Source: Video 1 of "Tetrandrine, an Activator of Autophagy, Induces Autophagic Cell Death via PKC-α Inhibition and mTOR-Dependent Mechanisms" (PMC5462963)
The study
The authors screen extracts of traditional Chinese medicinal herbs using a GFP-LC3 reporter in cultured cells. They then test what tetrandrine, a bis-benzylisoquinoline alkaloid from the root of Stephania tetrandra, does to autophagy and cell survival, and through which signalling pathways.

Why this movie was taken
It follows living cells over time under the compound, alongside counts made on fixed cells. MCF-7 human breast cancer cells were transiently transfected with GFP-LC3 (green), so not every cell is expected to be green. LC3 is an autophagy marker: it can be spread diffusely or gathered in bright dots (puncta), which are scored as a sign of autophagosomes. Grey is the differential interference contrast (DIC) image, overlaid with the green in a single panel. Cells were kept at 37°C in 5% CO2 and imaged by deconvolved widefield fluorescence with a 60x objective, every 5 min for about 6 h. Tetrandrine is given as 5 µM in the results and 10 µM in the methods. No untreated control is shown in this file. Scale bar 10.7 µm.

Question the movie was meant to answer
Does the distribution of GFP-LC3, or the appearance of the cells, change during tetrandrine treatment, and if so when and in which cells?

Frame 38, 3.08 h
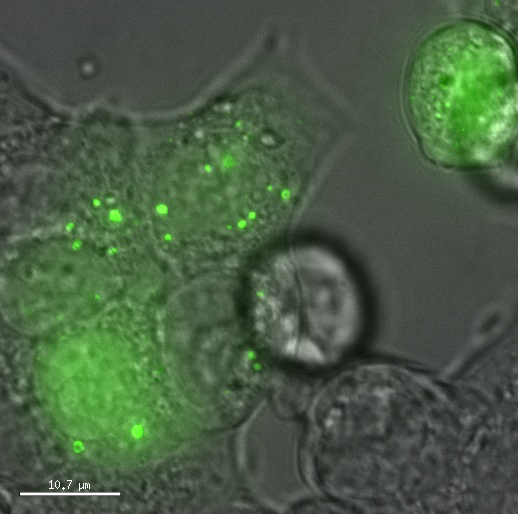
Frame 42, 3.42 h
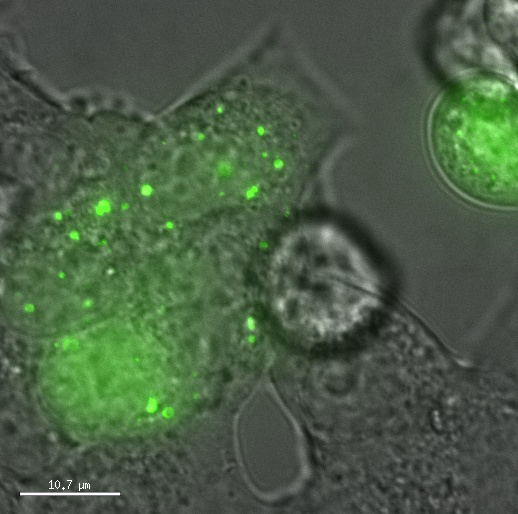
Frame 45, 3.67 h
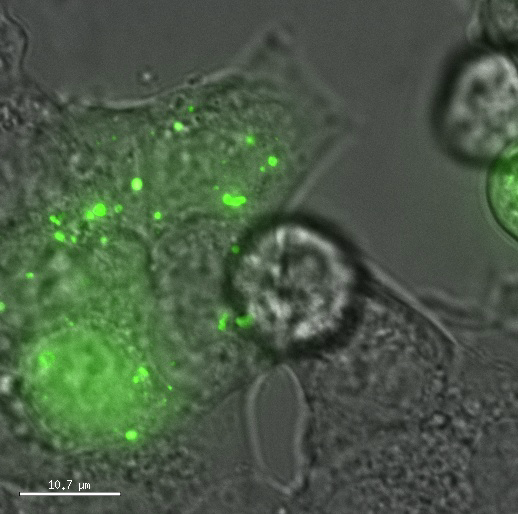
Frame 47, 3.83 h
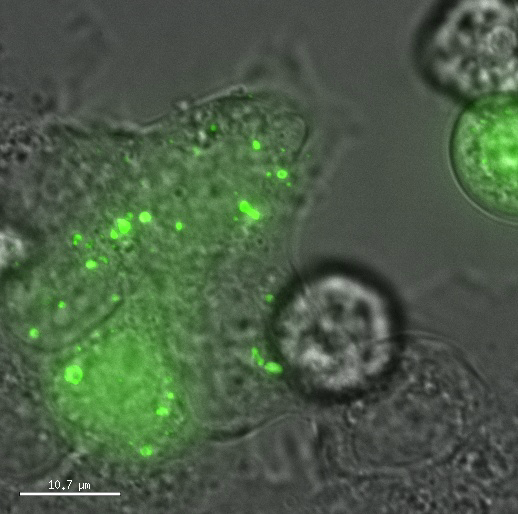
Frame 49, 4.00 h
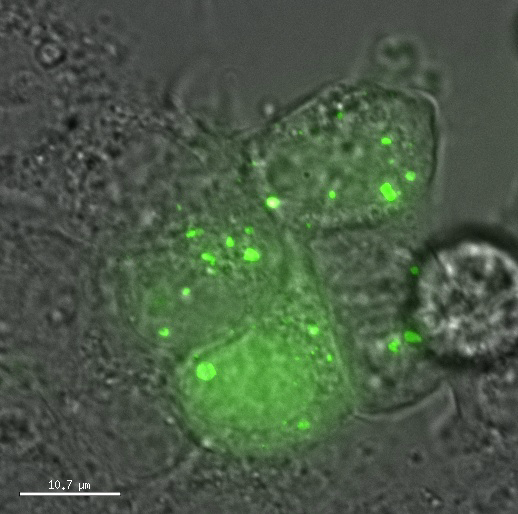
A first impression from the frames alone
A vesicle about 2 µm wide is ring-like at first and later looks filled with GFP-LC3, without going dark. Seen: a ring-like punctum is present by 3.08 h, and a ring near 2 µm is clear at 3.75-4.42 h, though they may be different structures. From about 5.17 h the large body in a similar place looks like a solid disc and stays bright to 6.00 h. Established: LC3 on a limiting membrane gives a ring, and acid quenches GFP. Inference: if the lumen really fills, reporter is moving inward (inner-membrane LC3 shed into the lumen, microautophagy or vesicle-in-vesicle fusion) in a compartment that is not acidic enough to quench it. That would point to impaired acidification rather than only more autophagosomes. Clipped display, focus and identity swaps are serious alternatives.

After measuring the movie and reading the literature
LC3 vesicle's apparent filling is mostly display clipping
One large autophagy-marker vesicle that seems to turn from a ring into a solid disc already had a bright interior; it became about a third brighter in one step at about 4.7 h, which pushed the green display to its limit and hid most of the ring.

What could not be tested comes first: lumen content and pH need unsaturated z-stacks, a pH-insensitive reporter and a lysosome marker. The evidence is one vesicle in one cell, with no untreated control.

Which vesicle? The ring at 3.08 h is a separate body of about 1 µm at the lower edge of the cell. The 2 µm ring comes into focus across the nucleus at 3.67-3.75 h, having been a dim patch. It is followed in 28 frames, with one 6.6 µm jump at 5.5 h that leaves identity likely but not certain.

Does it fill? It looks like a solid disc from 4.67 h, when the centre of the green channel reaches the display limit: 10 of 11 frames from 4.67 to 5.50 h, against 0 of 11 before and 0 of the next 4. Red minus blue gives a GFP estimate that largely escapes this limit. By it the centre was 0.86 of the rim in the ring period, 0.97 in the disc period and 0.86 again after 5.58 h. The transient rise is borderline to significant (p=0.026-0.076) and speaks for some change of shape or focus; it does not last. Part of the early ring and of its late return is DIC. Brightening the early vesicle by 37% with no change of shape turns 6 of 11 frames into clipped discs, so clipping explains most, not all, of the effect. The interior was bright from the outset, through label in the lumen or blur from planes 1 µm apart; a simple optical model allows both.

What changed? Total GFP rose 30-37% in one step at 4.67-4.75 h and stayed level, while nucleus and summed puncta did not step. One control punctum drifted up by about 11%. The outline was lobed then. Fusion is an inference: no partner was seen.

The acidity inference cannot be judged. GFP on the cytosolic face or in an unfused autophagosome stays bright at any lysosomal pH. The paper uses the movie only for puncta and cell bursting, and the other GFP-LC3 figures opened do not resolve such rings. Reduced acidity under tetrandrine is reported elsewhere with better tools, though acidic vacuoles in MCF-7 point the other way. Atg8-filled giant autolysosomes growing by fusion are known.

Verdict: the change on screen is real, but it is mainly clipping after a stepwise brightening; sustained filling is not supported.

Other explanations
1) Real filling of a hollow ring (inner-membrane LC3 shed inward, microautophagy, vesicle-in-vesicle fusion). FOR: core/rim rises for 11 frames (0.86 to 0.97); stays bright. AGAINST: interior already bright at the ring stage; rim gains too; ratio returns to 0.86; a step, not gradual. About 12%.
2) Polar or out-of-focus section of a hollow shell. FOR: z-steps were 1.0 µm, half the vesicle's diameter; an assumed Gaussian model gives 0.15-0.53 for a mid-plane shell and 0.70-0.82 at 0.8 µm off centre. It may explain the bright early interior and the small transient ratio rise. AGAINST as sole cause: in the model defocus lowers the peak, while the disc frames are brighter. About 13% as sole cause.
3) Lumen labelled from the start. Ratios fit the model 'mix' (0.83-1.0 near mid-plane). Not separable from rival 2 or a projection; compatible with the best explanation.
4) Identity swap. True for 3.08 vs 3.75 h; possible at 67-68.
5) Display gain change. Not supported: nucleus and summed puncta do not step. The one usable tracked punctum (C) drifts up about 11% over frames 56-59.
6) Impaired acidification. Plausible for tetrandrine, but one bright GFP vesicle does not test it: LC3 on the cytosolic face or an unfused autophagosome also stays bright. Cannot tell.

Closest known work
Nearest: PMC4428688 (opened): Drosophila V-ATPase loss gives growing giant autolysosomes with mCherry-Atg8a inside a LAMP1 ring, through continuing fusion. Same: a large Atg8/LC3 body that grows. Differs: organism, cause, pH-insensitive reporter, lysosome marker. What is left here: only a single stepwise 30-37% gain in one GFP-LC3 vesicle.
PMC9331307 (opened): tetrandrine in C2C12 keeps mRFP-GFP-LC3 puncta yellow, as chloroquine does. Same drug and inference of raised pH; population counts, no vesicle tracking.
PMC12691679 (opened): tetrandrine 10 µM lowers LysoTracker in HeLa within about 3 h; no LC3 morphology in the passages read.
PMC3838419 (opened): lysosomotropic amines raise GFP-LC3 and p62; no vesicle tracking.
PMC4429611 (opened): tetrandrine gives GFP-LC3 puncta and acridine-orange acidic vacuoles in MCF-7, which speaks against full deacidification.
PMC9082624 (search listing only, a check, not opened): V-ATPase-dependent LC3 on single membranes, another way to an LC3 ring.

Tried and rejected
Raw green profile: unusable at 57-67, core clipped. Red alone: mixes in DIC. The dim centre at 68-71 as proof of a hollow shell: rejected, DIC core is dark there. 'Brightening alone explains every disc frame': tested and only partly met, 6 of 11 frames. Display-gain change: not supported. Visible fusion partner before frame 57: none within 45 px. Tracking four control puncta: only 1 of 4 (C) usable, to frame 59 (27.5k, 29.5k, 30.4k, 30.6k at 56-59), which drifts up about 11%. Chroma profile of the 1 µm ring: too coarse.

